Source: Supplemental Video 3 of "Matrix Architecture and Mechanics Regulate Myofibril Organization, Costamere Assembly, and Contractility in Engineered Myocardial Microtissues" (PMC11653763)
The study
The authors build small heart tissues from purified human iPSC-derived cardiomyocytes seeded on synthetic dextran vinyl sulfone fiber matrices, each suspended between two flexible PDMS posts. They vary fiber alignment, matrix stiffness and post stiffness separately and test how each affects the tissue.

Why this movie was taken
It is part of the comparison of matrix stiffness, here on randomly oriented fibers; a companion movie shows aligned fibers. Brightfield, no fluorescent marker. Three panels side by side, each one tissue between a post at the top and a post at the bottom; matrix stiffness is printed above: 0.68 kPa (left), 10.1 kPa (middle), 17.4 kPa (right). Post bending stiffness is 0.41 N/m (soft) in all three. Tissues were not described as electrically paced; function was generally assessed after 7 days of culture. The methods give 65 Hz acquisition at 37 °C; no clock is printed and the movie's playback rate is not stated. Scale bar 100 µm.

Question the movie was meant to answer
How do the tissues and their posts move over time, and does this differ with the stiffness of a randomly oriented fiber matrix?

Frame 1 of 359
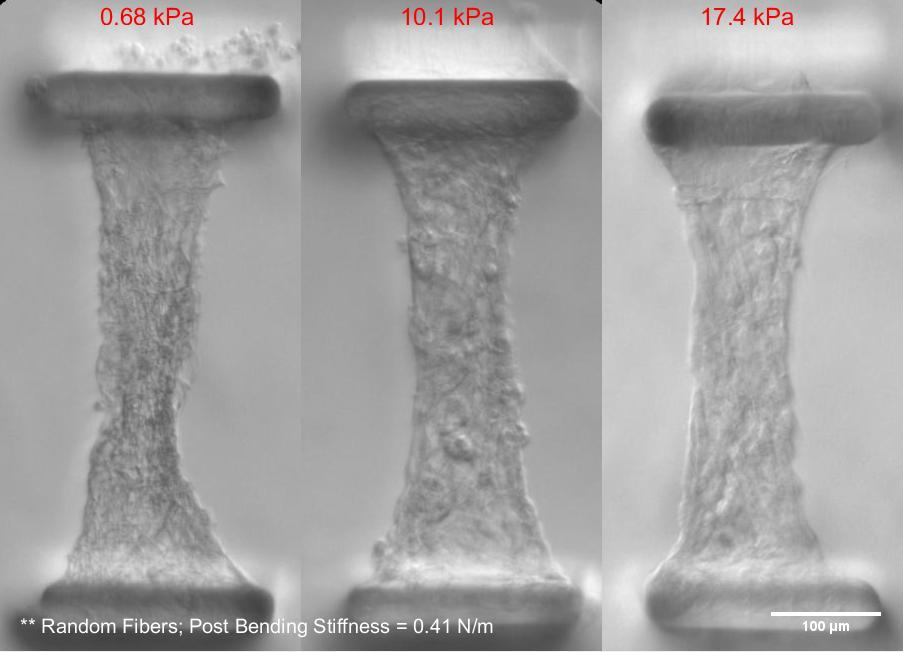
Each panel holds a miniature heart muscle: iPSC-derived cardiomyocytes seeded on a mat of randomly oriented dextran vinyl sulfone fibers, anchored to two flexible PDMS posts. In cardiomyocytes generally, an action potential admits calcium, the sarcoplasmic reticulum releases more, and myosin pulls on actin until calcium is pumped away. Junctions couple neighbouring cells electrically and mechanically, so a tissue can shorten as a unit and bend its posts, which then spring back and help re-lengthen it. With no pacing described, any beats probably arise from the cells' own automaticity.

The posts are equally soft in all three, so the comparison concerns the matrix. Cells must deform the fibers as well as the posts; a stiffer mat should absorb more of their force, though it could also change how the cells assemble and mature.

All three tissues now span their posts as continuous bands, flared at the anchors and narrower between, consistent with compaction under cell tension. The 0.68 kPa tissue has a pronounced waist toward its lower end, as if its mat yielded most there, while the stiffer two are more even in width. The 17.4 kPa posts sit somewhat closer together, but one frame cannot separate resting tension from a beat in progress or a mounting difference. Sarcomeres and cell alignment are not resolved.

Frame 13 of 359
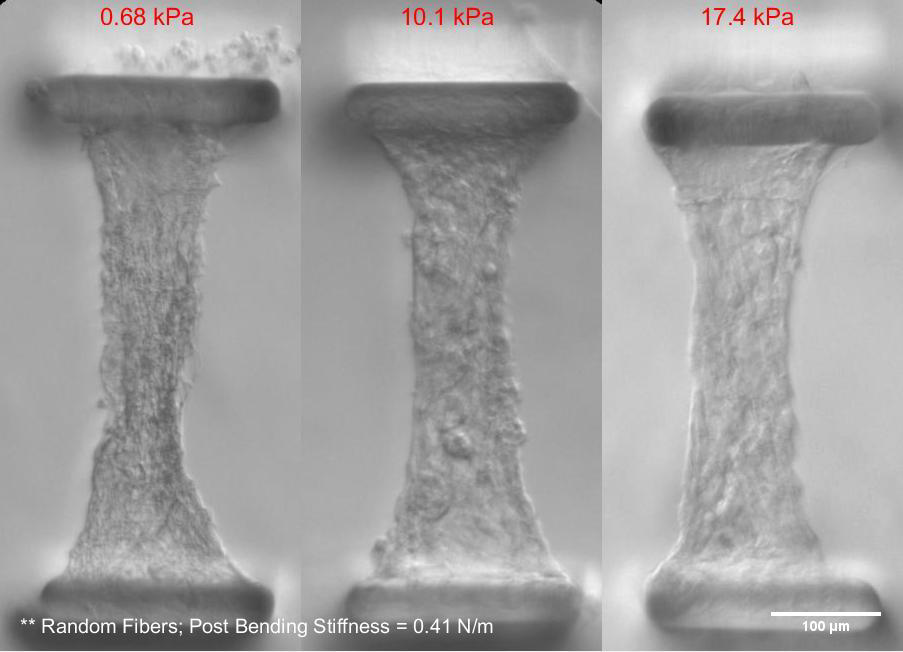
The 0.68 and 10.1 kPa tissues have left diastole and are contracting. Both stayed still for more than half of the interval, so their first-frame shapes were resting shapes; then, within about the last five frames, both began to shorten, nearly together. The 0.68 kPa tissue draws each post inward by about 3 µm, and its mid-length and waist swing sideways by about as much. The 10.1 kPa tissue draws each of its posts in by about 2 µm, and one upper flank has already pulled in by about 6 µm, so its cells also shorten strongly across the band. Such an abrupt start after rest fits a spreading action potential and calcium release recruiting many coupled cells nearly together, though neither is visible here.

The 17.4 kPa tissue and its posts have not moved. Its closer post spacing is therefore unlikely to be a beat in progress, leaving resting tension or mounting. It may simply be between beats, and since these are separate tissues, the shared onset need not mean shared timing. The greater early post pull on the softest mat fits fibers that resist shortening less, but neither contraction has clearly peaked.

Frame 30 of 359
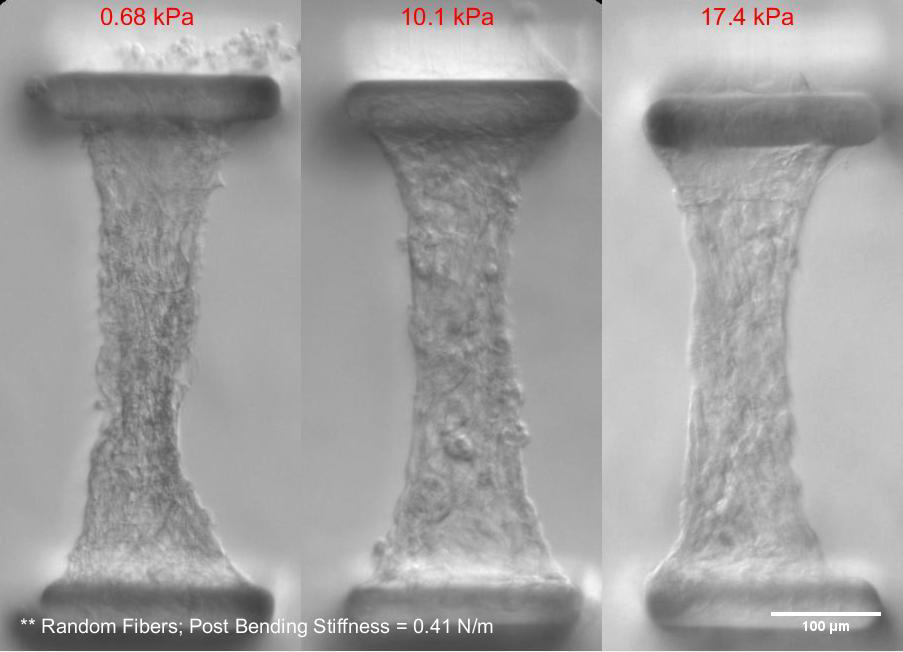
The 0.68 and 10.1 kPa tissues have passed peak contraction and nearly finished relaxing. Shortening peaked five to six frames after the last note, with each post drawn in by about 4-5 µm on the softest mat and about 2.5-3.5 µm on the 10.1 kPa mat. The 0.68 kPa tissue then re-lengthened about as fast as it had shortened, with a slower tail. Cytosolic calcium is probably being returned to the sarcoplasmic reticulum or extruded, so that crossbridges detach and the bent posts, perhaps with recoil of the fibers, re-lengthen the muscle.

Material within the 0.68 kPa tissue moves too: the upper region stretches back out with its post and the waist swings back sideways. In the 10.1 kPa tissue both posts ease outward, and cells lower in the band travel back with the lower post, as expected when a shortened segment re-extends.

The 17.4 kPa tissue rested through both of those beats and starts its own in the last frame or two: one flank has moved in by about 2 µm and its posts by about 1 µm. It is therefore not quiescent; it beats roughly 20 frames behind its neighbours.

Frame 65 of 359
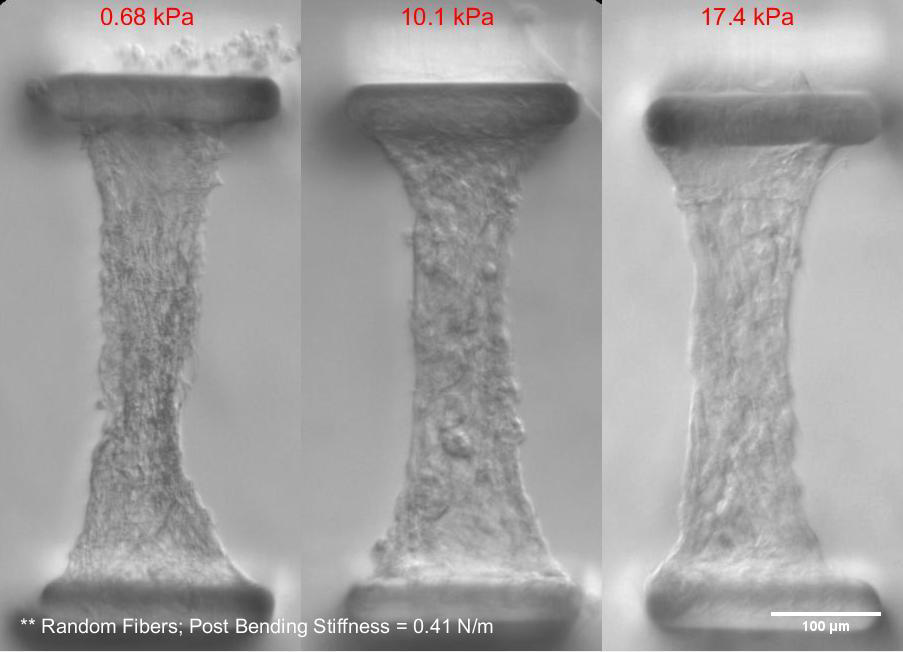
The 17.4 kPa tissue completes its first full beat. It contracts through the first ten frames, drawing both posts inward by roughly 4-5 µm, about 2 µN at the quoted post stiffness, and then re-lengthens, reaching rest by about two-thirds of the interval. Its cardiomyocytes therefore generate force that does reach the posts through the stiff mat. They also deform the band sideways: at mid-length one flank is drawn in by almost 10 µm while the other moves outward by about 3 µm, so the band both narrows and bows. Randomly oriented cells pulling partly across the long axis, or tension spread unevenly over the width, could cause this.

The 10.1 kPa tissue rests, then contracts in the last seven or eight frames and is close to its peak, its posts in by about 2-3 µm and one upper flank by more than 7 µm. The 0.68 kPa tissue follows about four frames later and is partway into its second beat, its posts in by about 2 µm. Their onsets fall about 50 and 54 frames after their first, consistent with spontaneous pacemaking. The two that started together are already slipping apart, which suits separate rhythms.

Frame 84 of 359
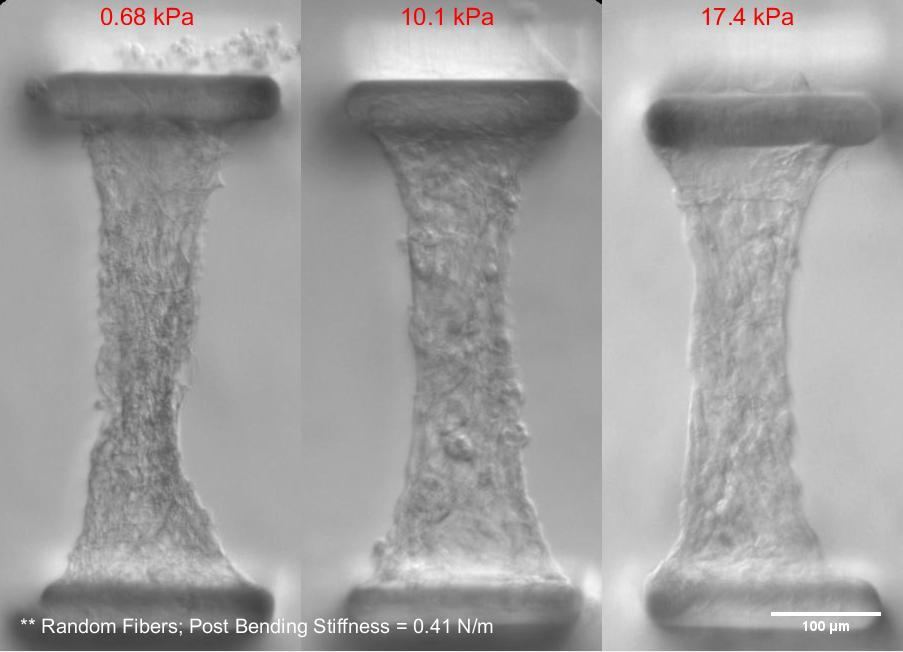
The 0.68 and 10.1 kPa tissues both complete their second beats. The 10.1 kPa tissue peaks first, within a few frames of the last note, and has re-lengthened soon after mid-interval: both posts ease out by about 3 µm, cells lower in the band travel back with the lower post, and the upper flank spreads outward again. The tissue therefore lengthens and widens together, suggesting that its cells also pull across the band, as randomly oriented fibers would allow. Falling calcium probably releases the crossbridges, letting post and mat recoil.

The 0.68 kPa tissue goes on shortening to a clear peak about mid-interval, with each post drawn in by about 4-5 µm and the waist swung sideways by a similar amount, the same size as its first beat. It is nearly relaxed by the end. Its peak now comes about six frames after that of the 10.1 kPa tissue, whereas their first peaks nearly coincided, so these two pacemakers run at slightly different rates.

The 17.4 kPa tissue rests until the last couple of frames, then begins its next beat, about 54 frames after its first; its posts have moved in by only about 1 µm so far.

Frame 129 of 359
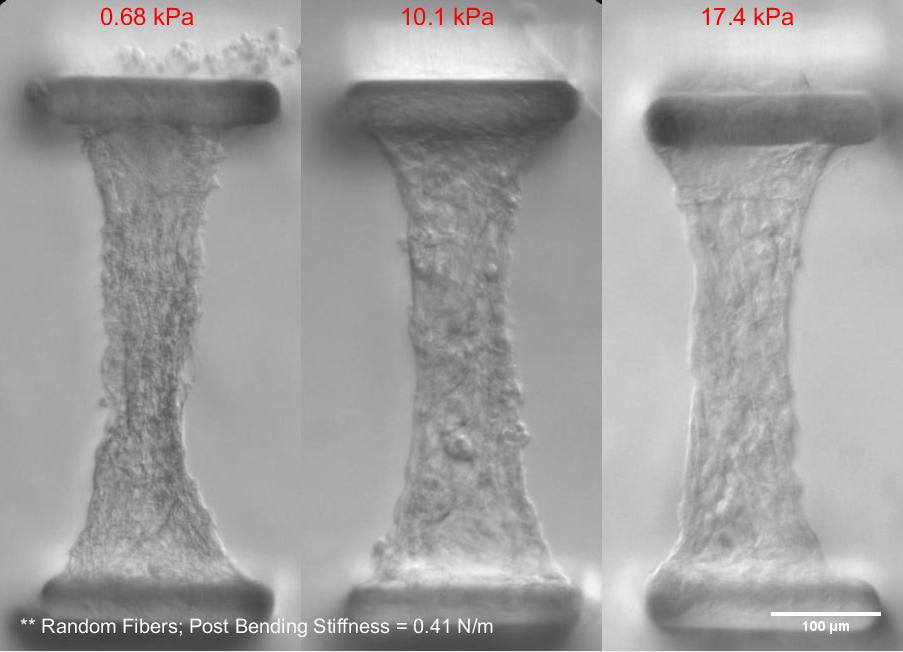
All three tissues beat in this long interval, one after another. The 17.4 kPa tissue contracts first, peaking about ten frames in, with each post drawn in by roughly 4-5 µm and its mid-length again bowing sideways, one flank in by almost 10 µm and the other out by about 3 µm. After it has relaxed, the 10.1 kPa tissue fires its third beat, drawing each post in by about 2.5-3.5 µm and one upper flank by more than 7 µm, and is back at rest by the end.

The 0.68 kPa tissue, after a long diastole, then contracts over the last dozen frames and is at its peak. Both posts are drawn inward by roughly 4-5 µm. At the quoted post stiffness, that is about 2 µN of added pull, a rough figure that omits force spent on the mat. The upper half of the band narrows by 3-4 µm as it shortens, so its cells pull across as well as along it. The waist hardly narrows but shifts sideways by 4-5 µm, probably because cells or fibers are unevenly distributed around it. The three onsets are well separated, so each tissue follows its own pacemaker.

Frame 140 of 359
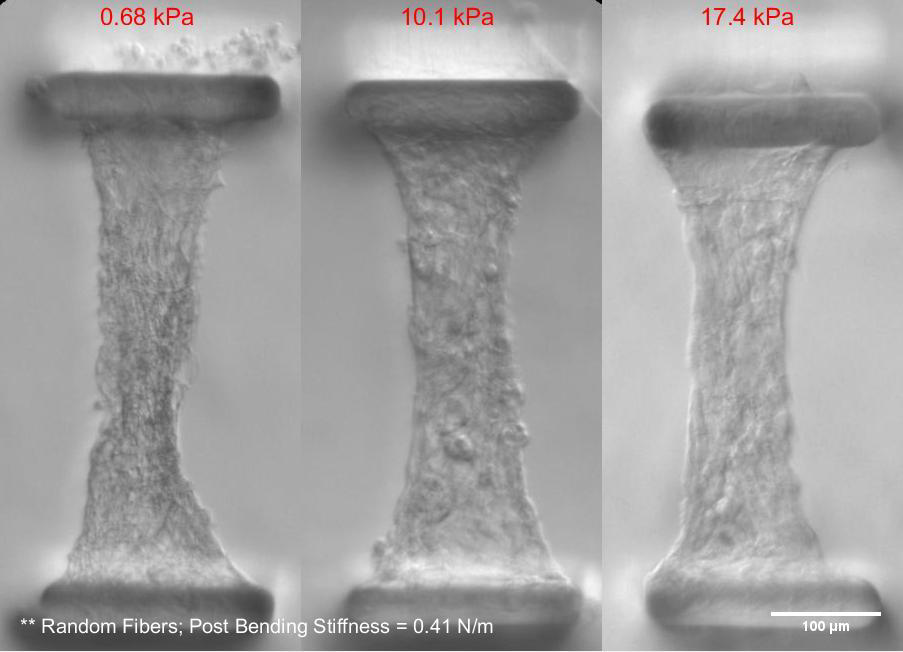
The 0.68 kPa tissue relaxes from the beat that had just peaked in the last note. Both posts ease outward steadily, each by about 4-5 µm, giving back roughly the 2 µN of added pull estimated earlier. The waist slides back sideways in step with the posts, which supports uneven contraction around it rather than drift. Calcium removal is probably letting crossbridges detach while the bent posts, and perhaps the fibers, re-stretch the muscle.

The 17.4 kPa tissue starts a clear contraction in the last few frames. One flank is drawn inward by about 4 µm and creases shift near the anchor, while the posts have given only about 2 µm. This is the early part of the beat, so the posts may yet move further. The sideways movement again leads, and the opposite flank has not moved, so the band narrows first on one side, probably because randomly oriented or unevenly distributed cells pull transversely.

The 10.1 kPa tissue stays in diastole, out of step with both neighbours.

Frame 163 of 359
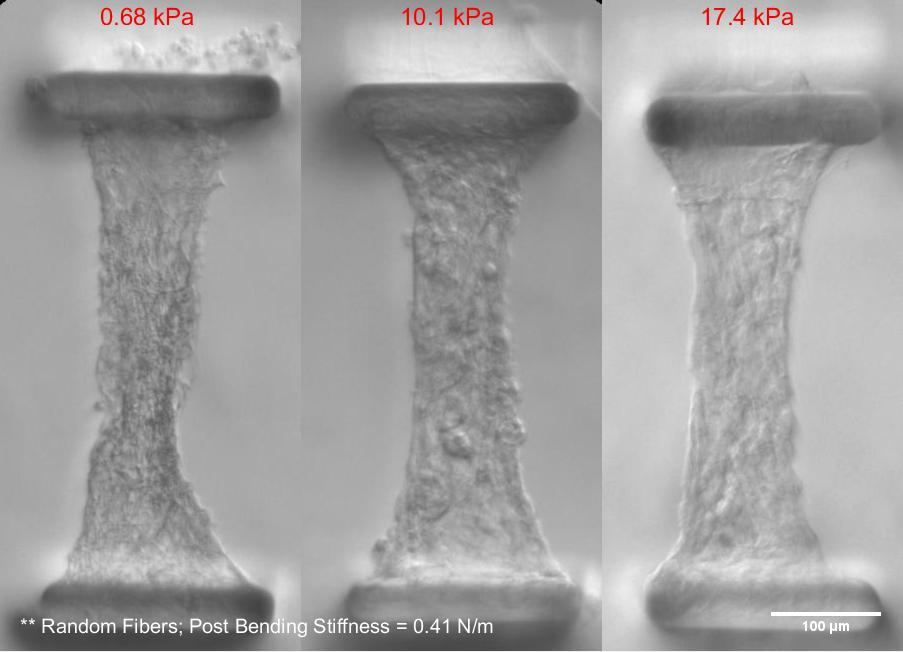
The 10.1 kPa tissue ends its diastole and contracts in the last six or seven frames. Both posts are drawn inward by about 2-3 µm, roughly 1 µN of added pull. One upper flank moves in by about 7 µm while the other barely shifts, and cells from mid-length down travel toward the upper post together with the lower post, so the upper segment probably shortens most. This onset falls about 50 frames after its third, matching its earlier gaps, so its pacemaking is steady.

The 17.4 kPa tissue completes the beat just under way in the last note. It goes on shortening to a peak near the first third of the interval, with each post drawn in by roughly 4-5 µm and one flank by almost 10 µm, then re-lengthens fully before the end. That return fits calcium removal and crossbridge detachment, with recoil of the mat and posts.

The 0.68 kPa tissue rests, its posts steady.

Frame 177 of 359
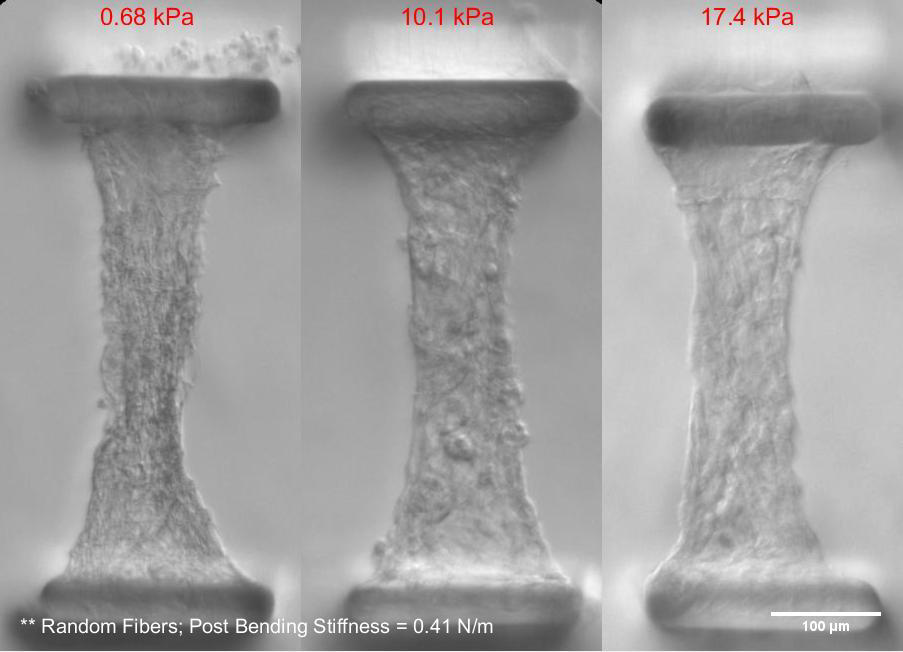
The 0.68 kPa tissue goes from diastole into another beat, having rested until about the last six frames. Both posts are now drawn inward by roughly 3-4 µm and still moving, and its waist swings toward the same side as before. That repetition favours a fixed unevenness in cells or fibers around the waist over a changing activation route. The onset comes about 54 frames after its last, the same gap as before, so its pacemaking looks steady. The abrupt start again suggests well-coupled cells recruited nearly together, although calcium and voltage are not visible.

The 10.1 kPa tissue reaches its peak a few frames in and then relaxes: both posts ease outward by about 3 µm, its upper flank widens, and cells from mid-length down slide back with the lower post. This reverses the earlier uneven shortening, probably as falling calcium frees crossbridges and the posts and mat recoil.

The 17.4 kPa tissue rests, its post and anchor creases steady, so the neighbours' beats do not share its timing.

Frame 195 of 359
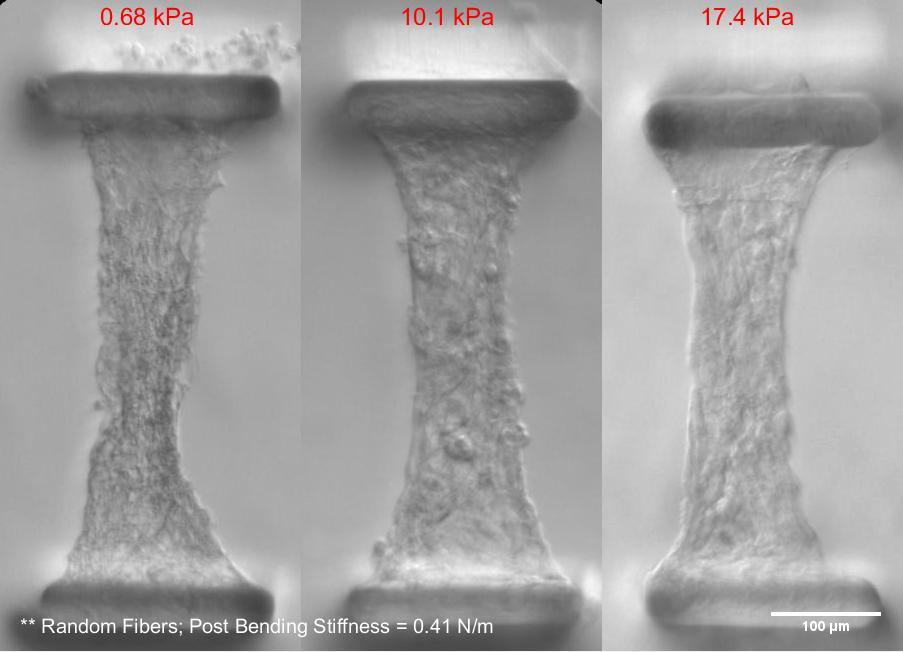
The 17.4 kPa tissue starts another contraction in the last few frames, after resting for most of the interval. One flank moves inward by roughly 4 µm and the creases below the upper anchor shift, while each post has given about 2-3 µm so far. This fourth beat opens as the others did, with one flank moving ahead of the other, so a stable feature of cell arrangement or tension across the band is likelier than chance in one beat. Its onset comes roughly 55 frames after the last, suggesting steady spontaneous pacemaking.

The 0.68 kPa tissue peaks early in the interval, with its posts in by about 4-5 µm, and returns to diastole. Both posts ease outward by similar amounts, and the waist slides back sideways to its resting place. Full, repeatable recovery suggests largely elastic recoil of posts and probably mat as crossbridges detach, with little lasting deformation.

The 10.1 kPa tissue remains in diastole, its posts steady.

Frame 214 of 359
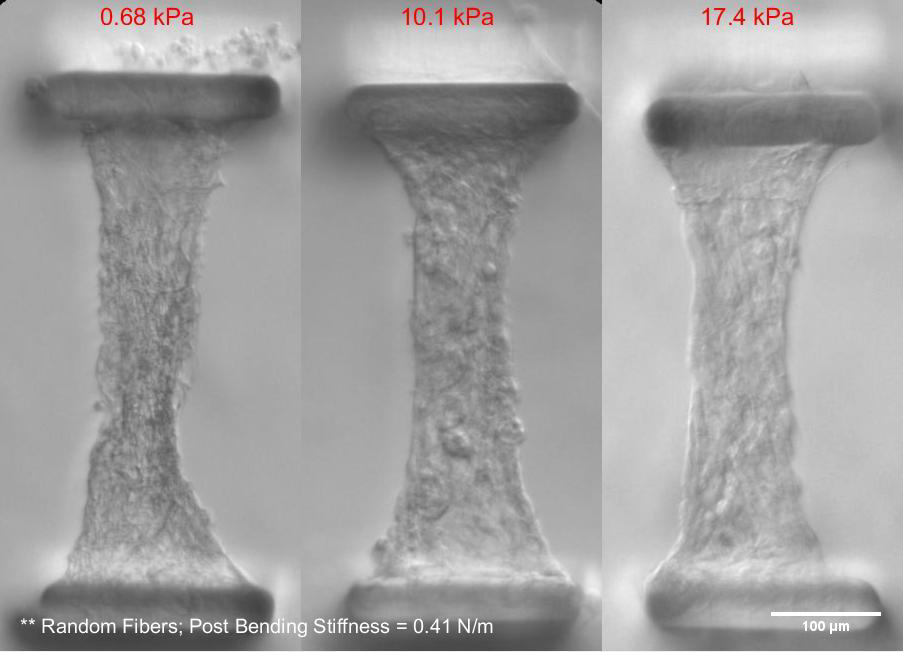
The 10.1 kPa tissue ends diastole and contracts in the last eight or nine frames, drawing its upper post inward by about 3-3.5 µm, roughly 1.5 µN of added pull, and its lower post by nearly as much. One upper flank narrows by more than 7 µm, and cells from mid-length down move toward the upper post with the lower one, repeating the uneven shortening of its last beat. This onset comes about 50 frames after the previous one, as its other gaps have done.

The 17.4 kPa tissue keeps shortening to a peak near mid-interval, its posts in by roughly 4-5 µm, and then relaxes: the posts ease almost fully out, its flank moves back outward and the anchor creases return. Calcium removal and crossbridge detachment probably set this phase.

The 0.68 kPa tissue rests, its posts and waist steady. The softest and stiffest tissues both show gaps of about 54 frames and the 10.1 kPa tissue about 50, so beating rate does not follow matrix stiffness here, though one tissue per stiffness cannot establish that.

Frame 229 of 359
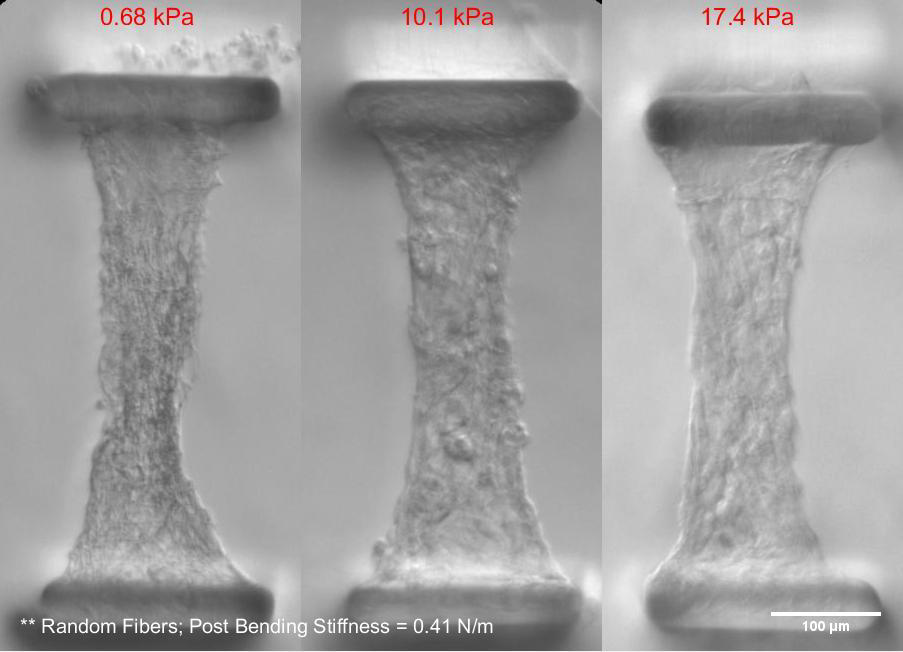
The 10.1 kPa tissue finishes its beat while the 0.68 kPa tissue begins the next. The 10.1 kPa cells hold their shortening for about the first third of the interval, then re-lengthen: the upper post eases outward by 3-4 µm, the left flank widens and cells in the lower half slide back away from that post. Most of this recovery is over soon after mid-interval. The brief hold suggests that calcium keeps crossbridges engaged for several frames before its removal lets post and mat recoil.

The 0.68 kPa tissue rests until the last couple of frames, then draws its upper post inward by 2-3 µm as its waist swings to the same side as before. This onset again falls about 50 frames after its last, strengthening the case for steady pacemaking and a fixed unevenness around the waist; its peak is not yet reached.

The 17.4 kPa post stays nearly still, with only small residual shifts in its flanks, probably late relaxation.

